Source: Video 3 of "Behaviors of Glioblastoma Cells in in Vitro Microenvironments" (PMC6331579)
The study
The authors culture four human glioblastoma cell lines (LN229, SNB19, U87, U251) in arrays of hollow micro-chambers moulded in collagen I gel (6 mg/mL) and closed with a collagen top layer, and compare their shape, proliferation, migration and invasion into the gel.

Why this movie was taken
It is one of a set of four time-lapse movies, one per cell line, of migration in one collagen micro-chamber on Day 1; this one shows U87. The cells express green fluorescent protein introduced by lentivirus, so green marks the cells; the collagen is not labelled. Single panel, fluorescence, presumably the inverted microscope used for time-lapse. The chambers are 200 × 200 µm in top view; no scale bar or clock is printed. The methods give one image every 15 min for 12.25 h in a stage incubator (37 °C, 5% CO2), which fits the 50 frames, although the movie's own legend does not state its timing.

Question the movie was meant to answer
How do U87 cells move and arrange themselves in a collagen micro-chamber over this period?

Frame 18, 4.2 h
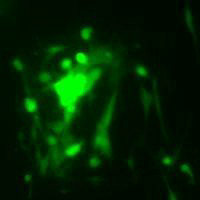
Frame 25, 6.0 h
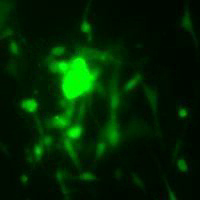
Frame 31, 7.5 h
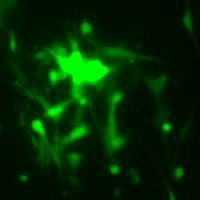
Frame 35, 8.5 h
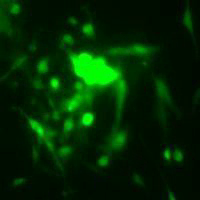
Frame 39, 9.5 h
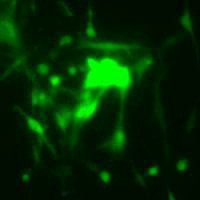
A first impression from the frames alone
The core's long-lived tether existed before the core reached it, so the core seems to have docked onto a free cell's process. Seen: a long tapering cell already stands upright in the open chamber at 3.5-4.2 h, well clear of the core. A short spindle meets its top at about 7.2 h, and this swelling moves up onto the advancing core by about 8.5-8.8 h. The lower body stays roughly in place throughout. From then on the core's lower corner is drawn into a smooth cusp continuous with the strand, which lasts to 12.2 h. The summary lists a retraction fibre as one explanation. The order of events makes a fibre drawn out of the core less likely, although the strand could have been replaced during the handover. Inference: the aggregate may gain anchors by capturing processes of outlying cells, with the intermediate cell acting as a coupler. This could help it cross open space.

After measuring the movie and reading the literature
Tumour cell clump joins an outlying cell's strand
In one recorded case, a moving clump of brain tumour cells met an upright outlying cell that was already there and stayed joined to it by a thin strand, which was remodelled on the way; similar bridges are already described for this cell line.

This is one event in one movie. The tests that would show whose membrane forms the strand, its depth and its tension could not be run, and the test of its proposed benefit came out negative.

U87 glioblastoma cells in these collagen chambers gather into a bright core within a day, and the movie follows one core across its chamber. The first reader proposed that the core's long tether was not pulled out of it but was an outlying cell's process on which the core docked.

The main order holds. A tapering upright cell is visible from about 3.3 h, and its upward process from about 2 h. The core was then 22-33 pixels away, and the path between them was no brighter than blur. After docking the strand is contiguous with the core in 17 of 18 frames. A fibre drawn wholly from the core is therefore unlikely.

Two details change the reading. First, the core's tip touched the strand at 6.25-6.75 h, before the short spindle arrived, and may have let go at 7.25-7.75 h before lasting contact. The spindle is not shown to be a coupler. Second, the strand nearly parted at frames 26-28, thickened at 31-34 and thinned after 36. The upright object may be two cells end to end, one merging into the core; the late strand may be new or redistributed membrane.

Some mechanical or adhesive link is plausible: the strand follows the core's edge more than a shared trend predicts, while the lower cell stays. Frame-to-frame agreement is weak. The proposed function has no support. The core had covered more than half of its path before contact, and its rightward speed was the same before and after. A later drift towards the lower cell was no larger than many time-shifted controls.

No second U87 chamber time-lapse exists in the set. The Day 3 confocal movie shows arms from a U87 core to outlying cells in single sections, so real contacts of this type occur. LN229 cells also make passing bridges, without a moving core.

The paper shows the armed clusters but not how arms arise. The kind of event is known: 'facilitator' and 'probe' cells bridge and draw aggregates together in Matrigel, and were seen in U87 itself, with a similar melanoma case. What remains new is the hollow chamber and a lone, stationary partner cell. Interest is modest. Two-colour labelling with confocal time-lapse, then cutting the strand, would settle it.

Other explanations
1. Strand renewed during docking (about 20% as the whole account; probably a contributor): the upper cell joins the core and draws a new fibre off the lower cell, or the spindle leaves one. For: near-break at frames 26-28, thin straight strand at 29, bright at 31-34, thin after 36. Against: lower body and upright strand visible throughout, no complete gap measured.
2. Overlap in projection, core and strand at different depths (about 12%). For: single widefield plane, saturated core, out-of-focus band. Against: strand moves with the core's edge beyond shared trend, while the lower body does not (x118 to 114 as the edge goes 103 to 132); smooth cusp; Day 3 arms lie in section with the core. Not excluded without depth.
3. Retraction fibre drawn wholly out of the core (about 5%). For: thin and tapering late on. Against: upright cell present about 3 h before contact, 22-33 px away.
4. Drift, gel movement or compression artefact (about 3%). Against: cells in the right corners shift by several px only (SD 2.5-5, partly shape change) while the core moves about 73 px. For: a speck ahead of the core also drifts right, but its track is unreliable in frames 16-26.

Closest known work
PMC4366230 (opened, passages), the nearest: 4D imaging of tumour cells in Matrigel. 'Facilitator' and 'probe' cells extend, meet end to end, recruit further cells into a cable that contracts and moves the smaller aggregate; both cell types are listed for the U87 glioblastoma line. Same: a cell bridge precedes joining and other cells add to it. Different: two aggregates embedded in Matrigel, over days, with demonstrated translocation; here one aggregate and one outlying cell in a hollow chamber, over hours, no pull shown. What is left as new: only the setting and that the partner is a single outlying cell that stays in place while the core travels on.
PMC5338862 (opened, passages): melanoma; a single cell's tapering projection reaches a large aggregate, a cable forms and contracts. Same motif; there the projecting cell is attached to a smaller aggregate.
PMC10605924 (abstract opening only): long prehensile protrusions of spheroid cells through basement membrane; other direction and purpose.
PMC3422298 (abstract opening only): short-lived contacts foster aggregation.
PMC6590889 (abstract opening only): fibroblasts accelerate aggregate coalescence by contact.

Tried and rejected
Speed-up at docking: none (1.44 v 1.45 px/frame; 46 of 48 time shifts as large). Turn of vertical drift towards the lower cell: not distinguishable (21 of 48). Frame-to-frame co-movement of strand and core: weak or negative (0.22 and -0.28; 0.14 and 0.23). Speck as a check for gel movement: first track jumped onto a cell, second needed hand-placed seeds. First ridge tracker sometimes left the strand; replaced by a dimmest-point path with a blur control after one failed run. Right-hand control corridors turned out to contain cells. Searches for capture of distant cells by glioblastoma clusters found nothing closer. My first draft gave the LN229 bridge to SNB19 and mislabelled the U251 chamber movie; corrected here.

